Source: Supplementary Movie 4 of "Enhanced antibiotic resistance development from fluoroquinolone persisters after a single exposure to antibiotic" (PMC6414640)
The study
The authors treat stationary-phase Escherichia coli with a high dose of the fluoroquinolone antibiotic ofloxacin (5 µg/mL, 5 h), wash it off, and film cells on fresh agar to study how survivors (persisters) recover and whether their DNA was damaged.

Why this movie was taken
It is a control. Washing does not remove all the drug, so cells that never had the high-dose treatment were placed on LB-kanamycin agar containing about 0.2 ng/mL ofloxacin, roughly the amount left over. The cells are E. coli (wild-type MG1655 in the matching experiments) with a PrecA-gfp reporter plasmid, kept by kanamycin; GFP reports recA promoter activity, used as a readout of the SOS response to DNA damage. Single panel: phase contrast in grey with GFP overlaid in green. Images were taken every 12 min; the file has 30 frames. No clock is printed, and total duration and scale are not stated for this movie.

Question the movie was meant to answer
Does the trace of ofloxacin by itself affect the growth, cell length or GFP signal of otherwise untreated cells?

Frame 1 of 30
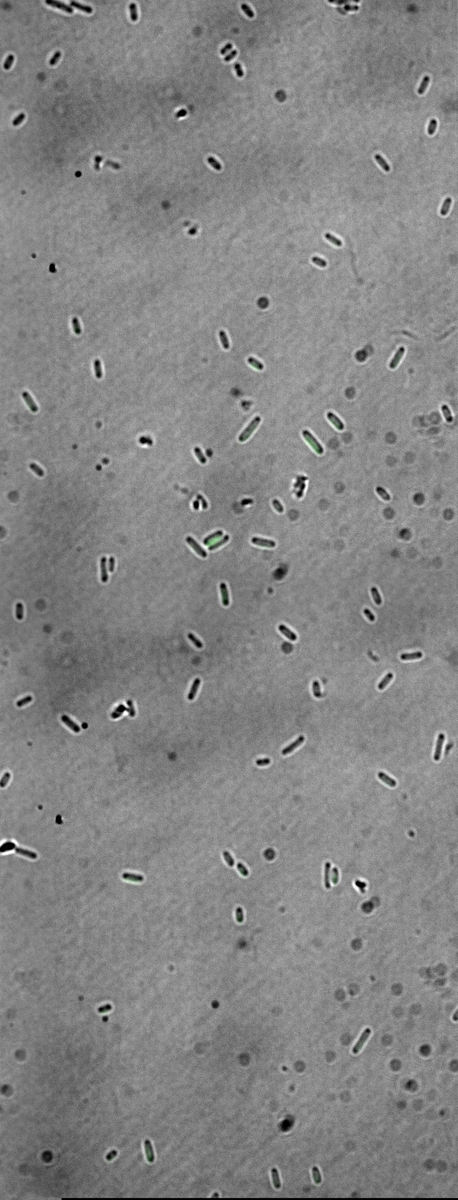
These are single E. coli cells, probably still close to stationary phase, newly placed on nutrient agar where they can resume growth. A healthy rod inserts new wall along its sides, replicates and segregates its chromosome, then divides at midcell through an FtsZ ring. Ofloxacin threatens this cycle by trapping gyrase and topoisomerase IV on cut DNA, and processing of those lesions can expose single-stranded DNA. RecA filaments on that DNA trigger LexA self-cleavage, which derepresses the SOS genes, including recA itself and the division inhibitor SulA. Damaged cells would therefore be expected to raise PrecA-gfp and elongate without dividing. The trace drug here is far below usual inhibitory doses for sensitive E. coli, so the test is whether it provokes either response.

At the start, most cells are short, separate rods, with some longer ones and a few touching pairs, and there are no filaments or microcolonies. GFP is faint or undetectable in most cells and clearer in a handful. RecA is known to have appreciable basal expression, so those brighter cells could reflect plasmid-copy variation, earlier GFP or spontaneous damage; with almost no time on the agar, the trace drug is an unlikely cause. One frame cannot show who is viable.

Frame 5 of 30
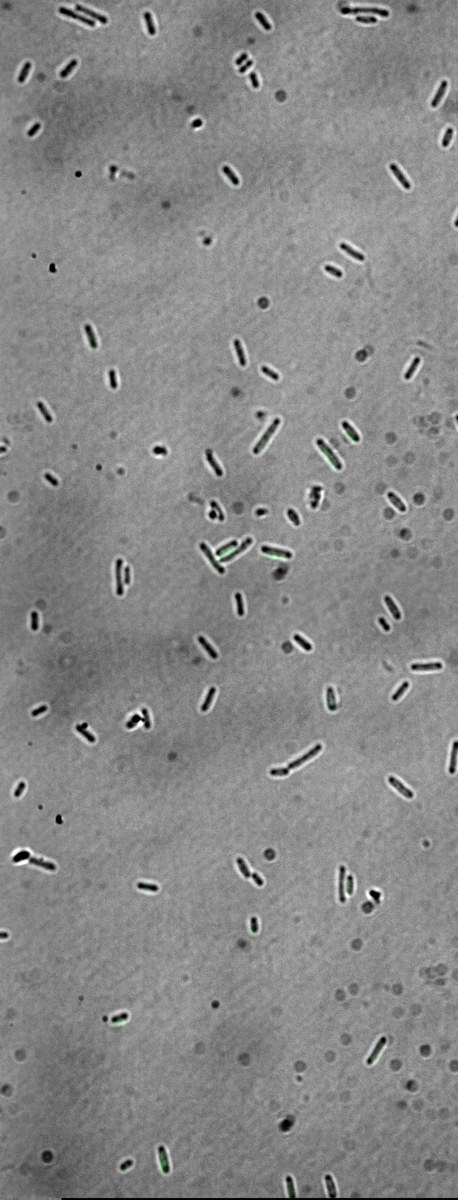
The cells are leaving lag phase: over about 48 minutes many rods lengthen, slowly at first and faster in the last two intervals, with little change in width. With nutrients back, they are probably rebuilding ribosomes and metabolism before wall synthesis reaches full speed. Exit from lag is uneven. Some rods have gained a third or more in length, and one has grown into contact with its short neighbour, while many small cells have not changed at all. That spread is known from drug-free E. coli leaving stationary phase (PMC8858994).

I see no clear division yet, but this is not evidence of a SulA block. Stationary-phase cells are typically small and must gain mass and replicate DNA before their first division. PrecA-gfp does not simply persist: the initially bright rods dim to well under half within 24 minutes, before growth could dilute them much, and one non-growing rod loses its signal altogether, so bleaching or a focus change is likely there. From 24 to 48 minutes the reporter rises again in perhaps a fifth of cells, including some that began dark. That looks like new GFP synthesis as cells wake, which basal recA expression or mild SOS could both supply. The trace ofloxacin has not prevented regrowth; whether these rods divide is the next test.

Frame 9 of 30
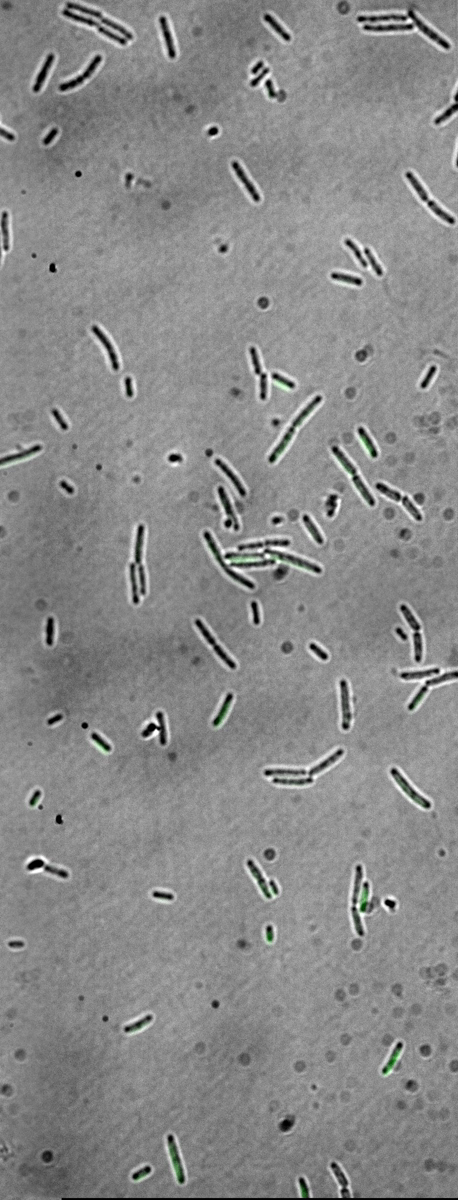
The growing rods have now begun dividing, so the trace ofloxacin is not imposing a general SulA-type block. Many have roughly doubled in length over these 48 minutes, and in the last two or three intervals several pinch at midcell and separate, the sisters kinking at the new poles or sliding alongside each other. This implies that FtsZ rings are assembling and building septa, and probably that chromosome replication and segregation are working well enough to permit it.

PrecA-gfp keeps rising through this interval, about doubling on average over the cells, with roughly a fifth to a quarter of them now visibly positive. The rise spans growing rods and some that scarcely grow: one tiny, nearly static cell brightens almost threefold, which a lack of dilution alone cannot explain, so it must be making GFP. At least one GFP-positive rod divides, its daughters dimmer. In the study's drug-free companion movie untreated cells show the same early pulse and the same scattering of brighter, slower rods, so waking from stationary phase, rather than the trace drug, is the simpler cause; mild SOS in individual cells stays possible.

Several long rods remain undivided, but they are still within a plausible first-division length. The smallest cells still lag or may be dead.

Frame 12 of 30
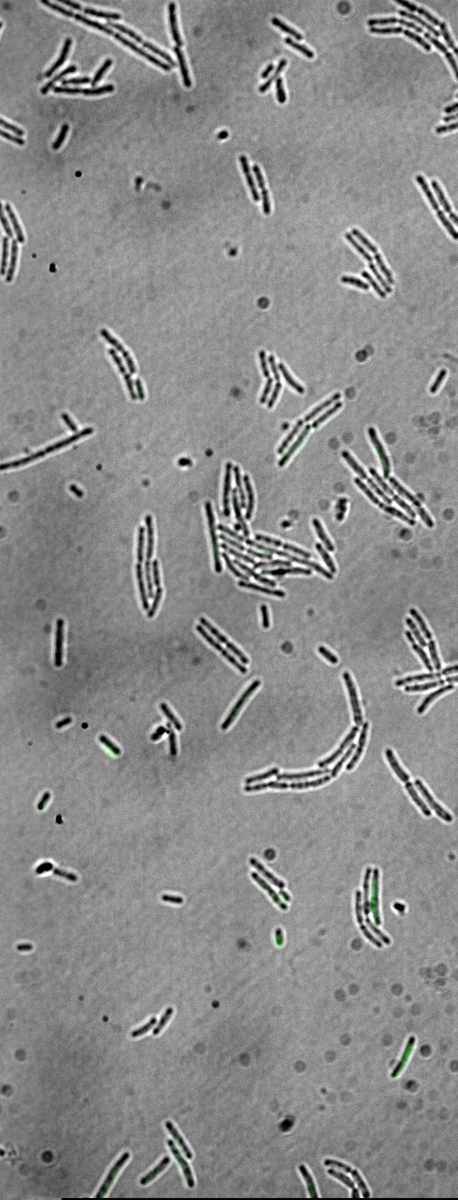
The dividing lineages have settled into repeated growth and division, strong evidence that they can replicate and segregate DNA despite the trace ofloxacin. In one isolated lineage, two sisters slide side by side within about 12 to 24 minutes, then each constricts again by 36 minutes. Elsewhere, first-generation pairs become groups of about four. Sliding probably comes from elongation against the sister and adhesion to the agar. Several long rods left undivided earlier have now split, so their length was mostly pre-division growth, not filamentation.

PrecA-gfp has stopped rising overall. It falls in the proliferating central cluster and in the daughters of one bright rod, as expected if growth dilutes the reporter faster than it is made. It persists in a few small, nearly non-growing cells, which dilute it little, and in about half a dozen rods that are elongating but not yet divided, where mild SOS or plasmid variation remains possible.

Lag exit is still uneven: one short rod has only now nearly doubled in length, while several others show no growth.

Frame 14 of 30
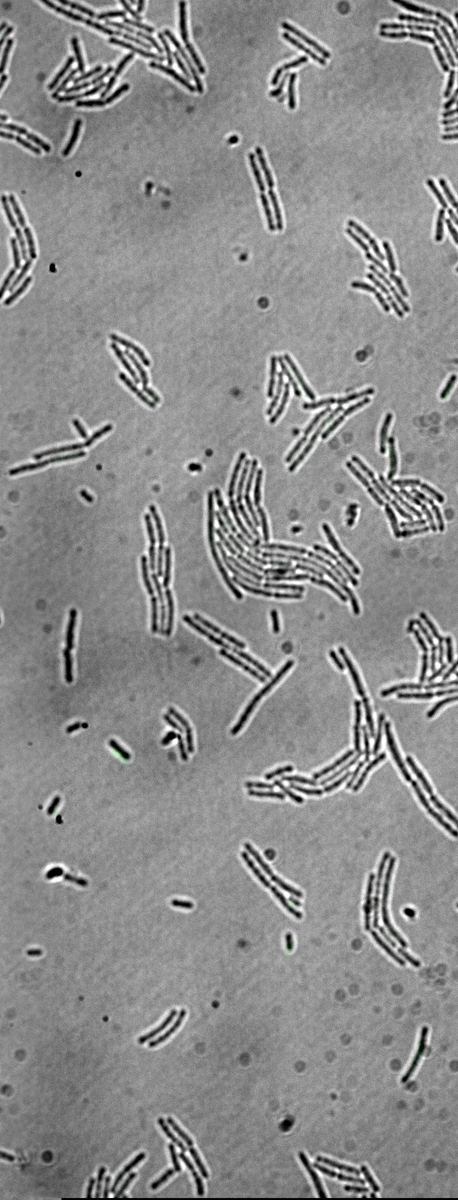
Growth is now fast enough to build tightly packed microcolonies, and GFP-positive rods that had lagged in division are catching up. One of them, beside the central cluster, splits into two offset daughters. An isolated rod lengthens by more than a quarter in 24 minutes while its GFP fades almost to background, with at most a hint of constriction. A late, GFP-dim rod grows similarly and is now pinched at midcell. Strong SOS should sustain recA expression and SulA would block septation, so these behaviours weaken the mild-SOS explanation I left open, although the isolated rod has yet to divide.

PrecA-gfp collapses across the field within these 24 minutes, including in cells that are not growing: the tiny bright cell falls to about a third with almost no change in size. Dilution therefore cannot be the whole cause. Bleaching, GFP loss or a focus change must contribute, and the overlay hides weak signal, so near-background does not mean promoter silence.

In the central cluster, elongating cells bend and align, probably as growth pressure meets adhesion to the agar. Several short rods still do not grow; one is merely overtaken by its elongating neighbour. They may be dormant or dead.

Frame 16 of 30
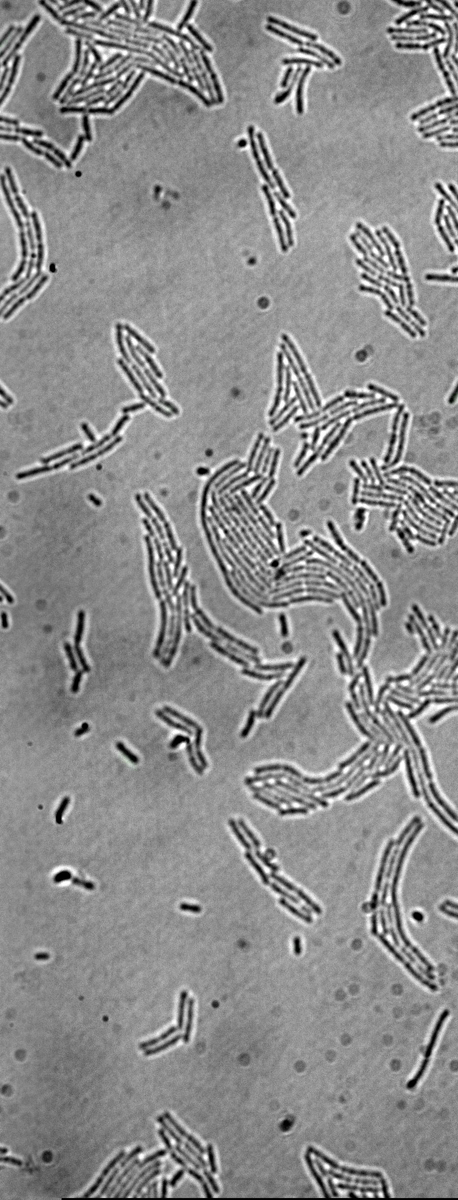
The late starters are catching up, and some cells divide again very soon after their first split. The rod pinched at midcell and a long GFP-dim rod near the central cluster both separate in the first 12 minutes; by 24 minutes at least one daughter of each appears to have split too. Such rapid re-division suggests the long mothers already held several replicated chromosomes, with further division sites maturing, as expected when growth accelerates after lag. In a lower isolated pair, both sisters split within the same interval, giving four cells.

The once GFP-positive isolated rod keeps lengthening but remains undivided, and is now well beyond the length at which most rods here first split. The dark spot near its middle lies where it crosses debris, so it is not evidence of a septum. Its division is delayed, by a long first cycle or a passing SulA-type brake.

PrecA-gfp is now near background in nearly all cells, and none brightens visibly. That argues against a growing SOS response, although fading in non-growing rods means dilution is not the only cause.

The central microcolony bends further and meets its neighbour as crowded cells push outward. Several short rods remain inert.

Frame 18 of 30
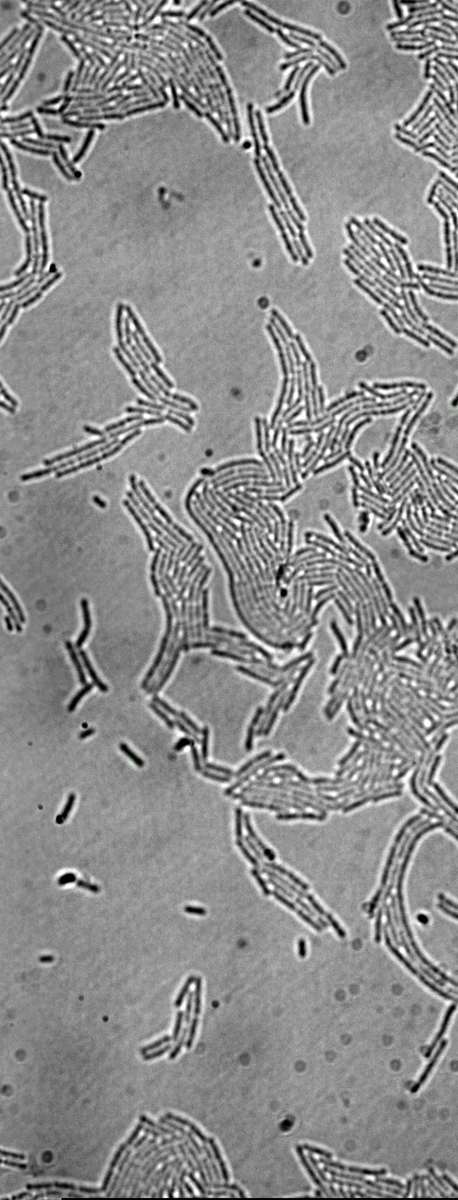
The lineages are now expanding into confluent sheets, because nearly every cell in them keeps elongating and dividing. Where two neighbouring microcolonies met through a narrow bridge of cells beside the central cluster, they broaden within 24 minutes into one sheet of mostly short rods with mixed orientations. Cells probably buckle and rotate as growth pushes them together against friction with the agar. One inert short rod seems to be swept against the advancing central cluster without growing.

The once GFP-positive isolated rod, left open earlier, lengthens first and by 24 minutes has separated into two offset daughters. It grew to nearly twice the usual first-division length before doing so, so its division was delayed but not permanently blocked.

A second candidate appears in a small fan of cells beside the upper colony: a rod that carried PrecA-gfp while short has lengthened by about a quarter in 24 minutes, to just past the usual first-division length, with no constriction. Crowding hides some other cell boundaries.

PrecA-gfp stays near background with no visible induction, at most a faint trace in one short, slowly lengthening rod. Most other short rods remain inert; the frames cannot separate dormancy from death.

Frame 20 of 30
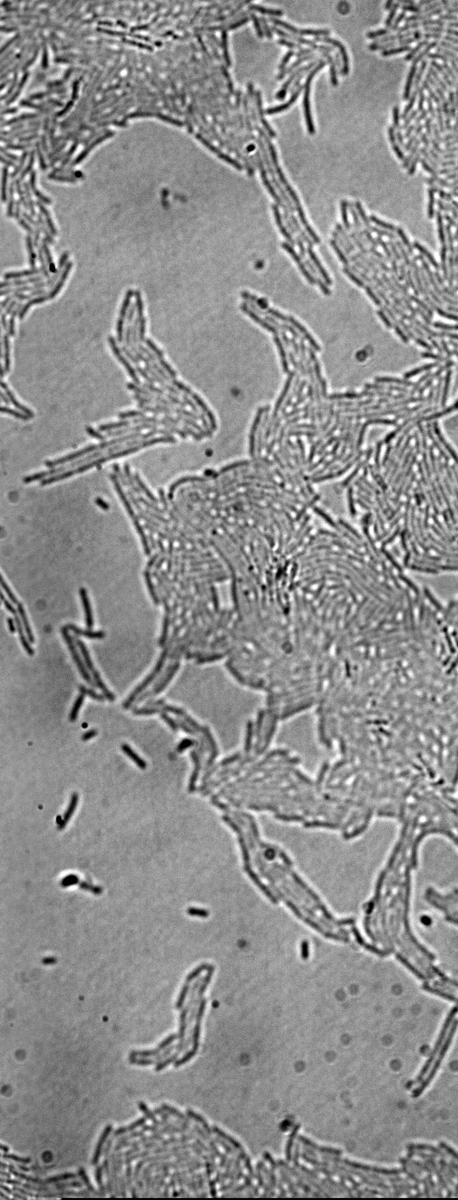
The microcolonies are merging and probably starting to grow upward, because their cells keep elongating and dividing faster than the sheets can spread sideways. Within 12 minutes the curved central cluster touches the strand-like colony beside it; by 24 minutes it has also closed most of the gap to the large sheet below, leaving small pockets of bare agar. Dark, short profiles multiply deep inside the crowded sheets, away from free edges. In other E. coli colonies, in-plane compression eventually lifts cells into a second layer (PMC4208374), and that is my best reading here, although trapped inert cells could account for some.

In a sparse late-starting lineage, a bent rod splits in the first 12 minutes and one daughter swings almost crosswise, so division also continues where there is no crowding.

PrecA-gfp shows no visible induction, and most edge cells remain short rods. The exception is the rod in the small upper fan, which lengthens by about a fifth, still smooth and undivided, so its division appears to be held back. Cell lengths in the packed interior can no longer be judged. Most scattered inert rods remain unchanged, but one isolated short rod has at last begun to elongate, so not all of them are dead.

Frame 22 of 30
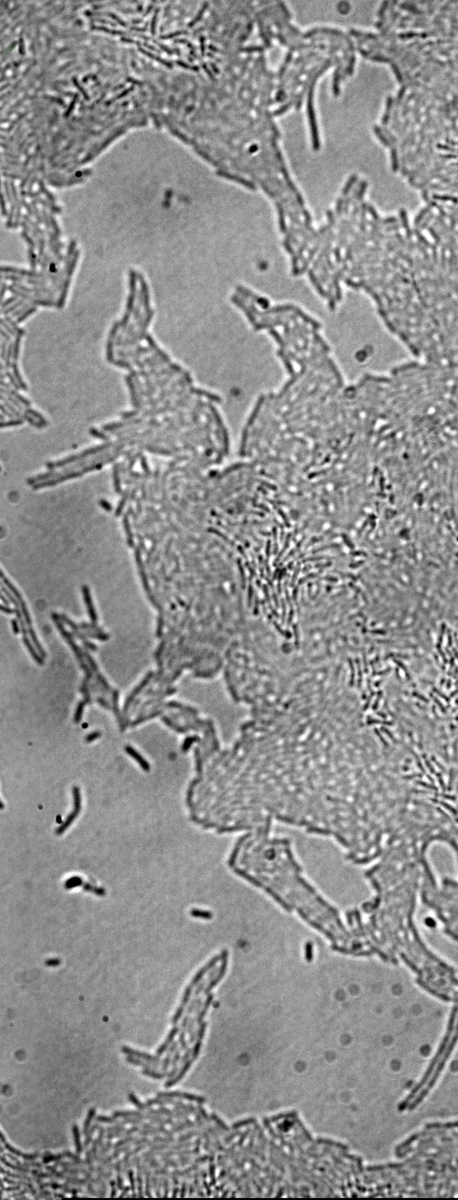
The crowded sheets are now building a second layer, which confirms the upward growth I inferred earlier and rules out trapped inert cells as the main source of the dark interior profiles. In the central cluster, the small dark knot grows within 24 minutes into a broad, roughly radial patch of many distinct rods, and similar patches enlarge or appear inside neighbouring sheets. Cells are probably squeezed off the agar where in-plane pressure is highest, then elongate, divide and are joined by more lifted neighbours. Most upper-layer rods look short, though tilt could shorten their apparent length.

Outward growth continues too. In the first 12 minutes the central cluster fuses with its neighbours and one agar pocket nearly closes; by 24 minutes that pocket is filled. The sparse late lineage keeps growing and reaches the sheet's edge.

One cell in the upper gap behaves differently: the fan rod lengthens by roughly another quarter without a visible septum, and is now well beyond the length at which most rods here first divided. It is probably a filament, though without PrecA-gfp above background at this stage.

PrecA-gfp shows no convincing induction. The isolated late starter lengthens and bends, while most inert rods remain unchanged.

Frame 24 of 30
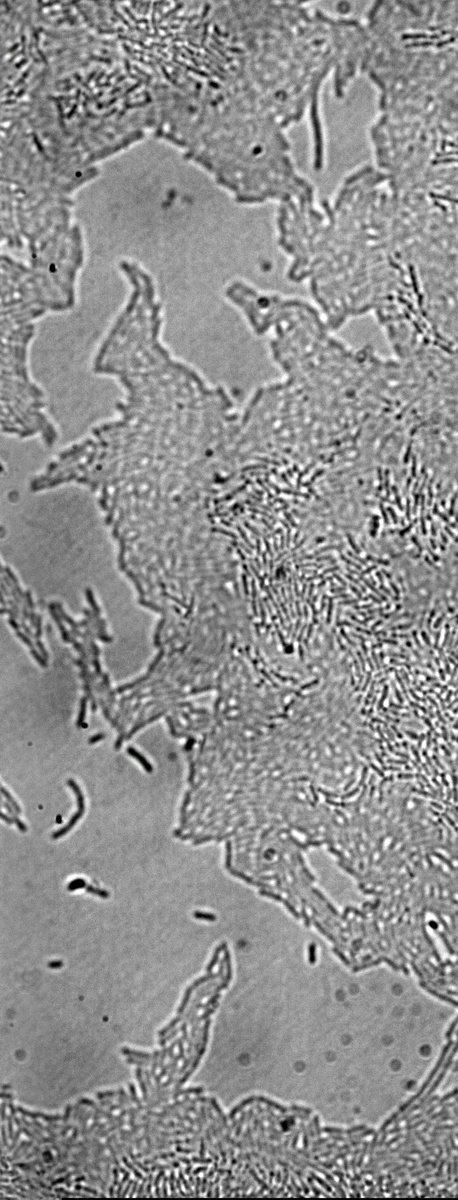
Vertical growth is now overtaking sideways spread in the crowded sheets. The second layers in and beside the central cluster widen within 12 minutes and nearly join by 24, with cells locally aligned. Cells already lifted are probably elongating and dividing while more are squeezed up. A new upper-layer strand starts near a shrinking agar pocket at 12 minutes and extends by 24, so lifting is not confined to deep interiors; in other E. coli colonies a second layer can start where colonies collide (PMC4208374).

At the edges, sheets first touch, then pinch off or fill agar gaps, and the lower isolated microcolony fuses with the sheet beneath it.

The long, dark rod in the upper gap keeps lengthening, its free tip advancing steadily, and is now about twice the length at which most rods here first divided, with no visible septum. It is probably a true filament, one of very few; hidden septa cannot be excluded. It carried PrecA-gfp when short but shows no rise now. An isolated bent rod also lengthens and curves further, still within the range of a long first division. One short rod beside the sheet, among the last to lose GFP, has lengthened only by about half over some three hours, without dividing. Several others remain unchanged. PrecA-gfp stays near background overall, giving no sign of SOS induction.

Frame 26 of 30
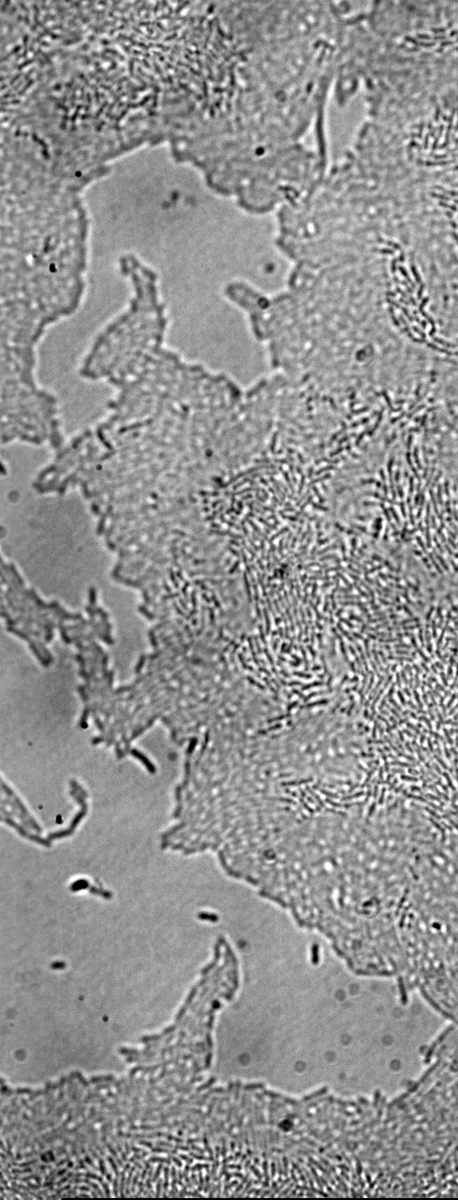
The sheets are filling their last enclosed gaps while the upper layer spreads, both driven by continued growth in confinement. Two agar pockets shrink to narrow slits within 12 minutes and are gone by 24, as cells advance from all sides. Around the central cluster, the upper-layer patches join into a nearly continuous field of short rods. A small patch to its left enlarges at each interval, and the strand beside the vanished upper pocket widens, probably through division of lifted cells and further lifting.

The isolated bent rod now kinks into segments by 12 minutes, and by 24 its chain is longer, has paired cells at one end and touches a neighbouring microcolony. It appears to have divided, so its length was delayed division rather than lasting filamentation. The long rod in the upper gap still shows no clear division as the sheets close around it, so it remains a possible filament.

Several short rods stay inert, and PrecA-gfp shows no visible rise.

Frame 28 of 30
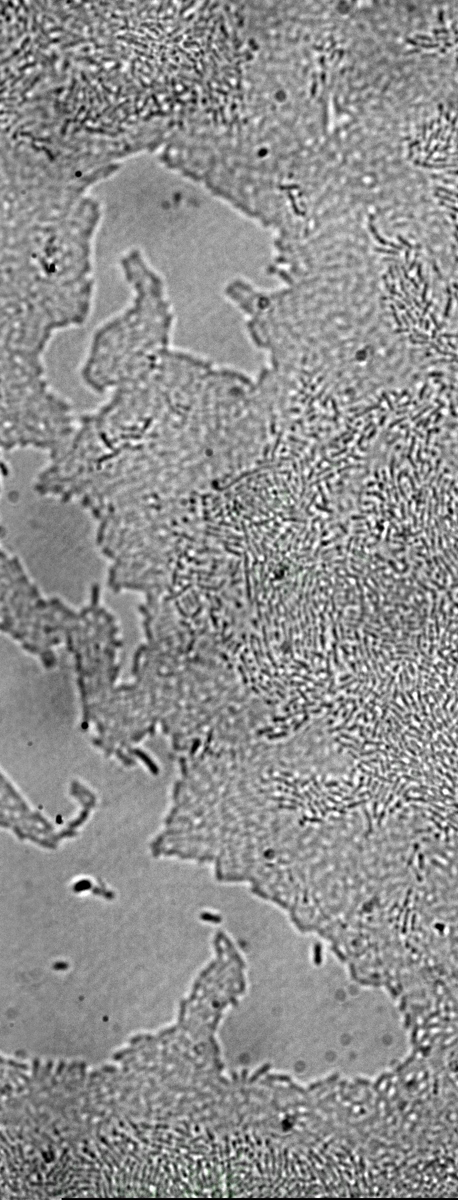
The colony is thickening and still spreading: the upper layer around the central cluster absorbs the patch to its left within 24 minutes, while the large upper gap loses about a quarter of its open area as its edges advance. Lifting is also starting in thin sheet near free edges. A few rods on the peninsula below that gap become a small upper-layer group, so pressure is enough to lift cells even there. Where sheets converge they still fuse, broadening the bridge to the left-hand sheet.

A faint PrecA-gfp haze appears in the thick lower colony at 12 minutes and is clearer by 24, with traces in the central cluster. It lies over stacked cells, but layering alone does not explain it: the upper colony is also layered and shows none. Basal GFP summed across layers, slower growth that dilutes it less, or uneven illumination could contribute, and so could inheritance, since both hazy colonies include descendants of early bright rods. Mild local SOS induction cannot be excluded.

The upper pocket shrinks to a slit and the long rod can no longer be followed; it had shown no division up to then, which leaves a filament as the likeliest reading. The isolated short rods remain inert.

